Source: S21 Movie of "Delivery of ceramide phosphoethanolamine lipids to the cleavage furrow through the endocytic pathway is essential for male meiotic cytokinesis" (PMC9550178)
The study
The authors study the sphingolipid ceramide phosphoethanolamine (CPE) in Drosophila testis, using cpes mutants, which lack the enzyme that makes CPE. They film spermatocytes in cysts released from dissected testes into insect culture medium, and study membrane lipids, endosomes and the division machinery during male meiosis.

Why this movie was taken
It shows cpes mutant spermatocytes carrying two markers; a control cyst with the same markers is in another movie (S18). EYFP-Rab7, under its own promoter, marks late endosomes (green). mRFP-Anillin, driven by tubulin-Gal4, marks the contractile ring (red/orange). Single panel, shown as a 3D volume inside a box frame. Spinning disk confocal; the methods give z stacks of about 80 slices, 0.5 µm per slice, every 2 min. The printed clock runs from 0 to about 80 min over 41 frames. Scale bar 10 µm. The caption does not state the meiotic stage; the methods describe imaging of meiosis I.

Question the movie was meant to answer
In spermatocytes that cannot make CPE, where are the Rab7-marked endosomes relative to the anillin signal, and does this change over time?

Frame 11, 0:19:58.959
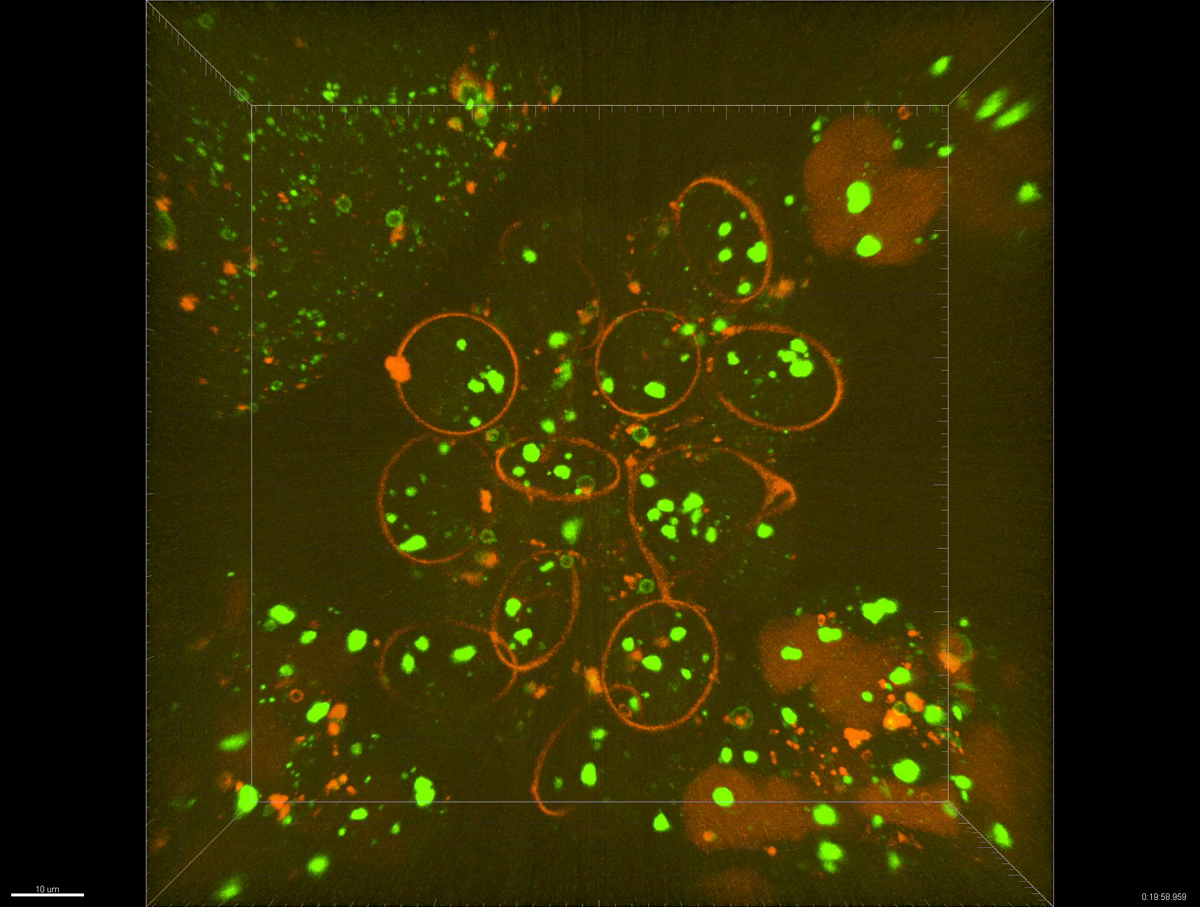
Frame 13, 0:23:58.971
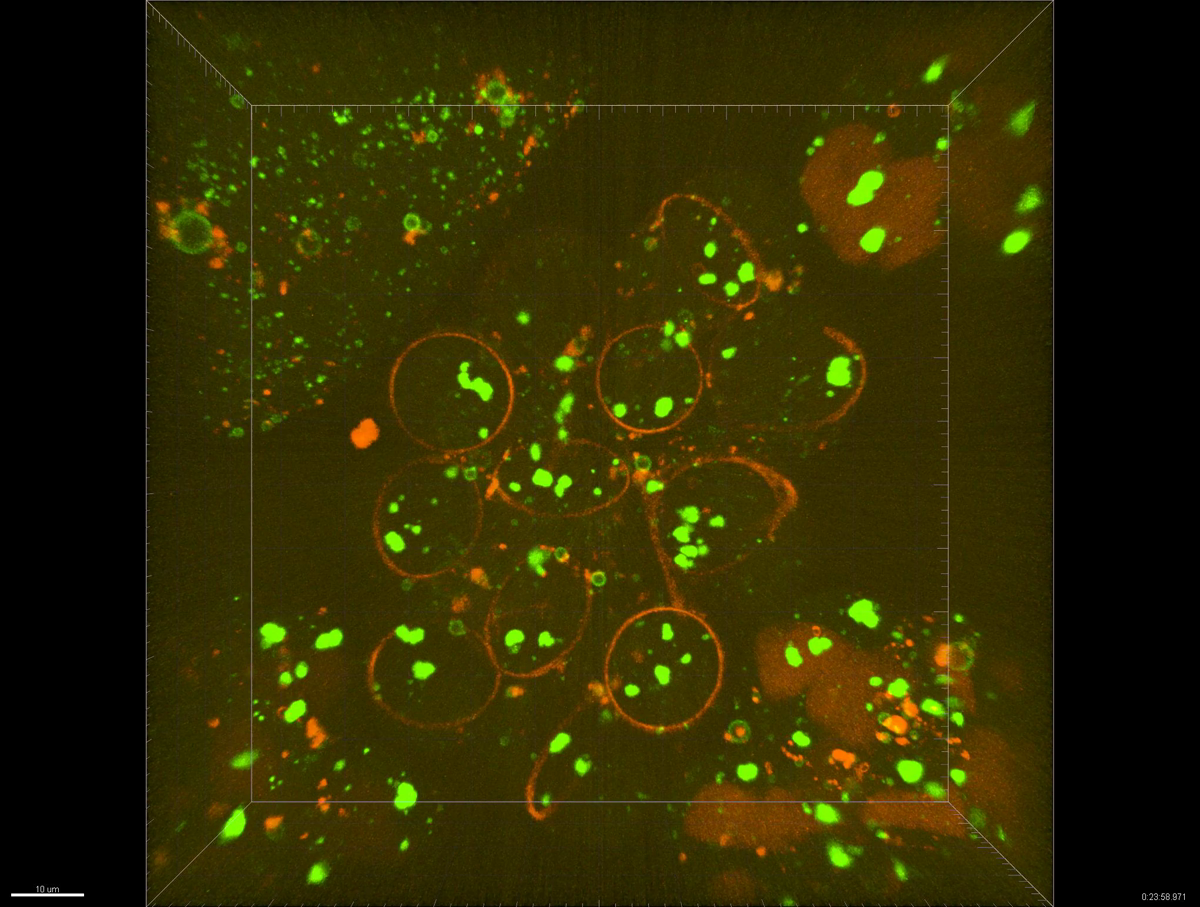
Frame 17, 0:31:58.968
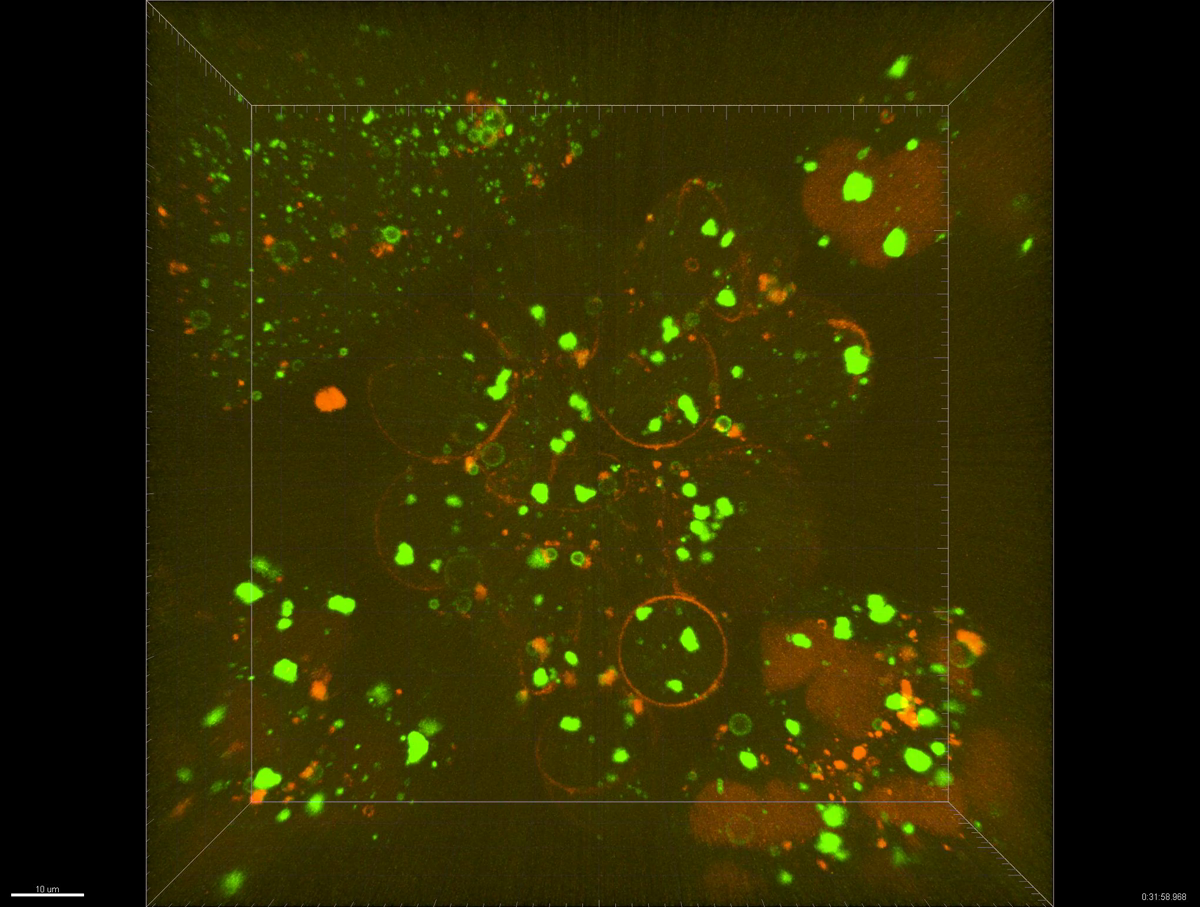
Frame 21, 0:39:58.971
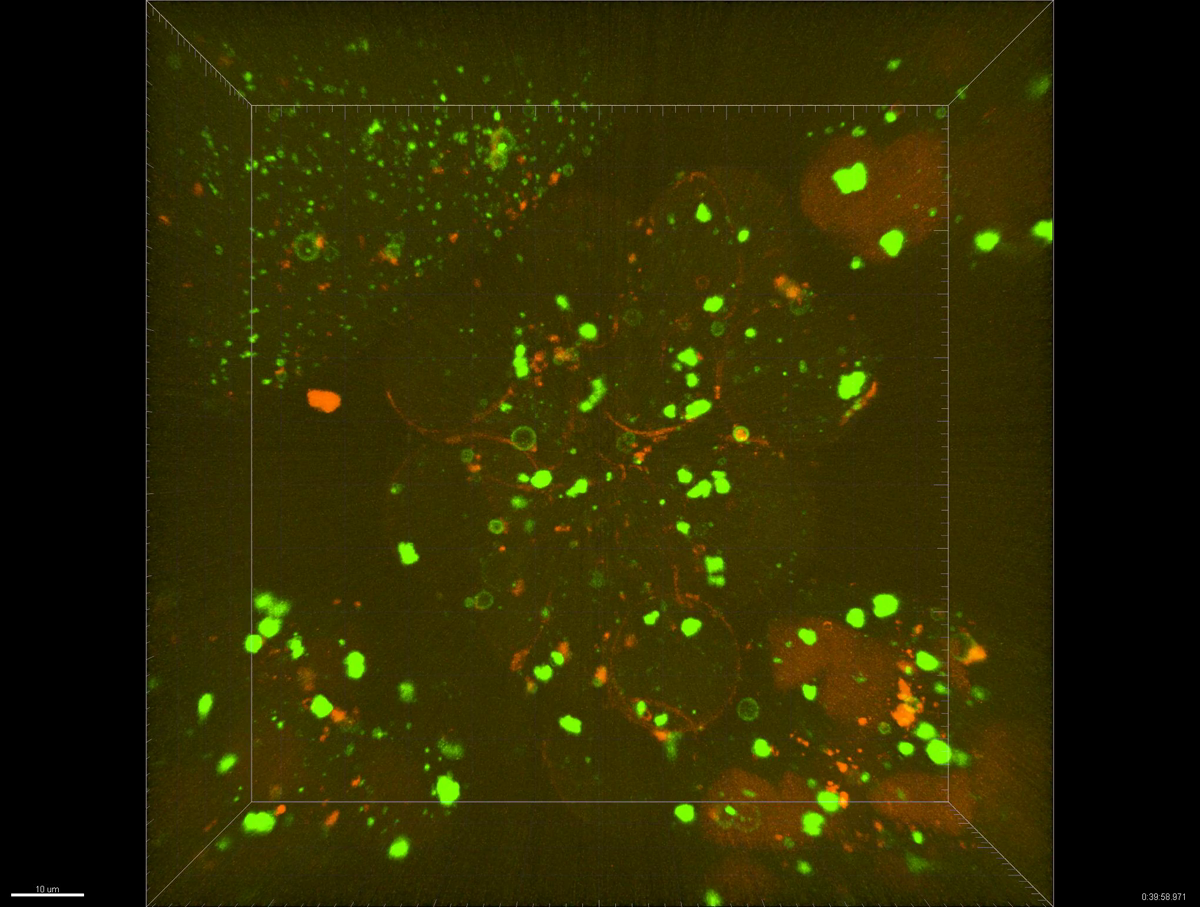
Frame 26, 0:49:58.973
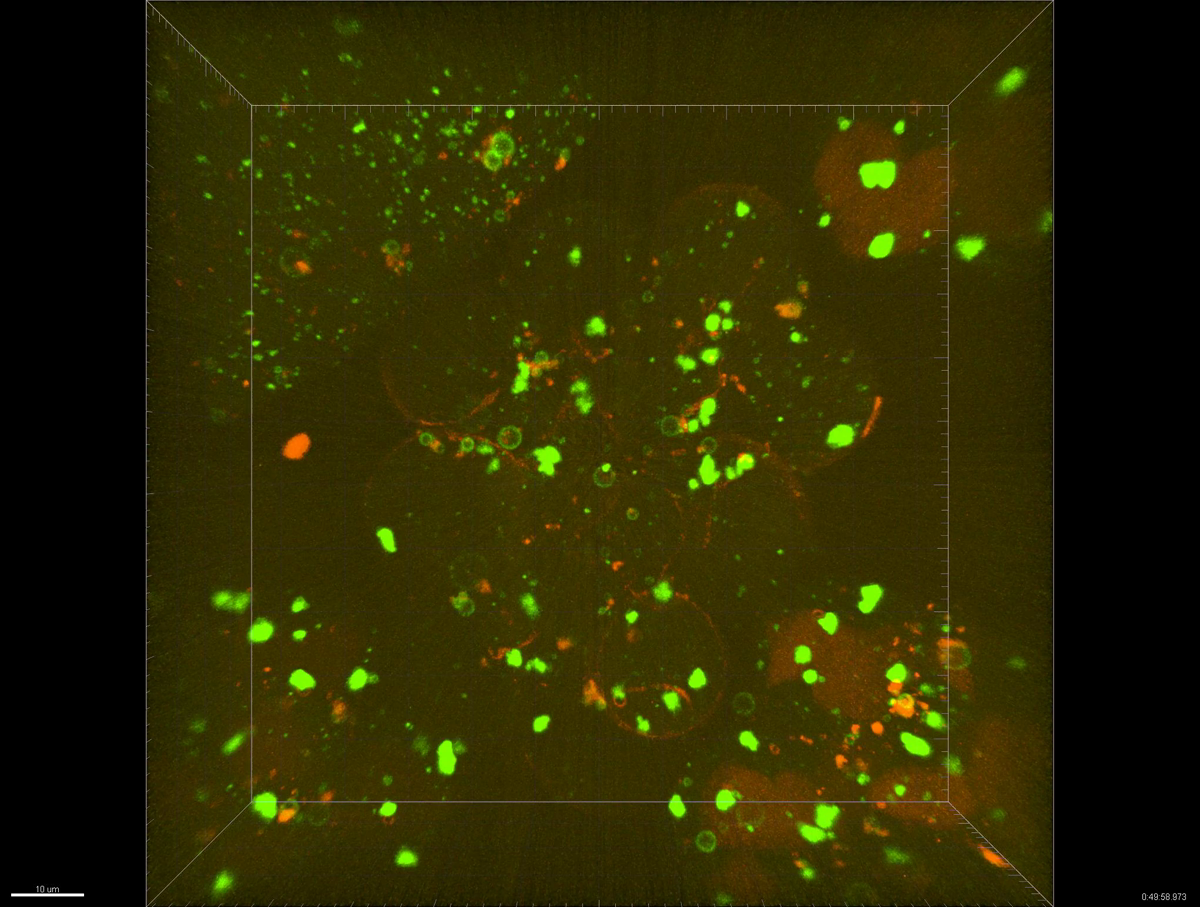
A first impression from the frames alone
Rings open on one side and the surviving arc shortens into a dense bar. Seen: several rings lose anillin along one side while the other side survives. In the outermost right-hand cell the arc condenses to a bar of about 6 µm at 50 min and 3 µm at 80 min; the lower cell's residual band does much the same. Inference: contractility persists locally while continuity or membrane anchoring fails at one place, and the free arc then recoils or contracts. The alternative is plain disassembly from one side. The surviving side differs among cells, being outer in one and lower in others, so a local cue such as neighbour contact or a ring canal may choose the weak point.

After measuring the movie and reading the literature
Failed division rings open on one side
In fly sperm-forming cells lacking the lipid CPE, three of six measured division rings lost their marker mainly on one side, and in one of them the remaining piece shortened to a small bar while losing about half its signal.

During male meiosis the contractile ring should close to a small ring canal. In this CPE-deficient cyst it fails, often unevenly. Of six roughly face-on rings fitted, three lose anillin mainly on one side after being nearly complete (right-hand, left, middle). The second left ring was incomplete throughout, the lower ring faded with little asymmetry, and the bottom-left could not be followed.

The shortening is narrower than the first reader wrote. It was measured in one ring of six. The right-hand ring is gapped on its inner side by frame 10; its outer remnant becomes a bar of about 6 µm at 50 min and 3 µm at 80 min, stable over thresholds. The left and middle remnants keep roughly 30-45% of the circle from frame 19 to 26 without a steady decline. The lower cell's band seems to shorten, by eye only.

In the other cpes ring movie, S3, with myosin, open arcs and bent chords are visible. Three tracked objects shorten and one does not. By eye, rings close in control S18 and S2 and in rescue S4.

Whether arcs contract or only dissolve cannot be settled. The tests that would decide (myosin inhibition, laser cut, membrane marker, raw z stacks) cannot be run here. For the one bar, total signal falls nearly with length (exponent 0.74; 1 is loss at fixed density, 0 is contraction without loss). Peak brightness rises between frames 14 and 23, but from a trough, and returns to the frame 12 level by the end; mean brightness is flat to falling. One S3 arc loses density as it shortens, as plain disassembly predicts. No cue for the weak side emerged.

Most of this kind of failure is reported. The paper describes uneven constriction, detachment, sliding to one end and destabilisation from one end, and plots them in Fig 4B; the reviewer response agrees that rings detach. The nearest other paper opened shows anillin and myosin rings removed from one side in COPII-depleted spermatocytes, and exocyst mutants show ring rupture. What remains is a face-on view of one-sided anillin loss in three cpes rings and the length record of one bar: a small addition.

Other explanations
1. Plain disassembly, the remnant being the last part to go (about 0.45). For: total signal nearly follows length; S3 arc D loses density; about 55% of bar signal goes at f23-41. Against: exponent interval excludes 1 in one bar, though clipping, blur and projection could bias it.
2. Projection, tilt or exit from the z range (about 0.05). For: the bar jumps position between frames. Against: several rings affected while their outlines stay in view; similar arcs with myosin in S3.
3. Bleaching or phototoxicity (about 0.05). Bleaching about 10% in S21 is too small. In S3 the reference cyst's 99th percentile fell 149 to 114 (f33-63), so S3 intensities are confounded. Phototoxicity cannot be excluded, but control and rescue cysts close.
4. A local cue sets the weak side (not exclusive of the above): cannot tell. Surviving side is outward in 1 and roughly inward in 2 of the 3 clear rings. Rab7 clusters lie within about 50 deg of the surviving side in 3 of 4 rings and opposite in 1: too few.
5. Uneven assembly: S18 control rings also begin as partial arcs (f32, f36) but close. It may apply to the second left ring; it does not fit the left and middle rings, which were nearly complete first.

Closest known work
Nearest: PMC11050551 (opened, passages). Sar1/COPII-depleted Drosophila spermatocytes form myosin, septin and anillin rings that are then removed from one side, and the furrow returns. Same cell type, proteins and one-sided loss; different gene; the passages read do not follow a remnant shortening. What is left as new: one-sided anillin loss in cpes cells seen face-on (3 of 6 rings) and one bar's length record.
PMC9550178 (source, opened in passages): detachment, sliding, one-end destabilisation; differs in not measuring the remnant.
PMC4631508 (opened, passages): exocyst mutants show minimal constriction, regression and ring rupture.
PMC5303273 (opened, passages): Rab1 mutants have unconstricted, fragmented rings, fixed cells.
Abstracts only: PMC3758542 (Syndapin links membrane and ring), PMC12916326 (loose-ended bands anchored along their length), PMC6063732 (ring components per length in C. elegans).

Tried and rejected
Rab7-cluster side and neighbour side as predictors of the surviving arc: inconsistent. S3 tracking: trackers A, C and later D fell on the same object, E was lost, early masks merged. Usable: A from f40 (13.1 to 6.7 µm), F (12.0 to 6.4 µm, f37-63), D to f40 (11.6 to 4.3 µm); B from f44 did not shorten. S3 lengths assume its scale bar is 10 µm. Automatic lumen detection found only 1 small closed ring each at S18 f40 and f54 and missed others seen by eye, so closure in controls is by eye.

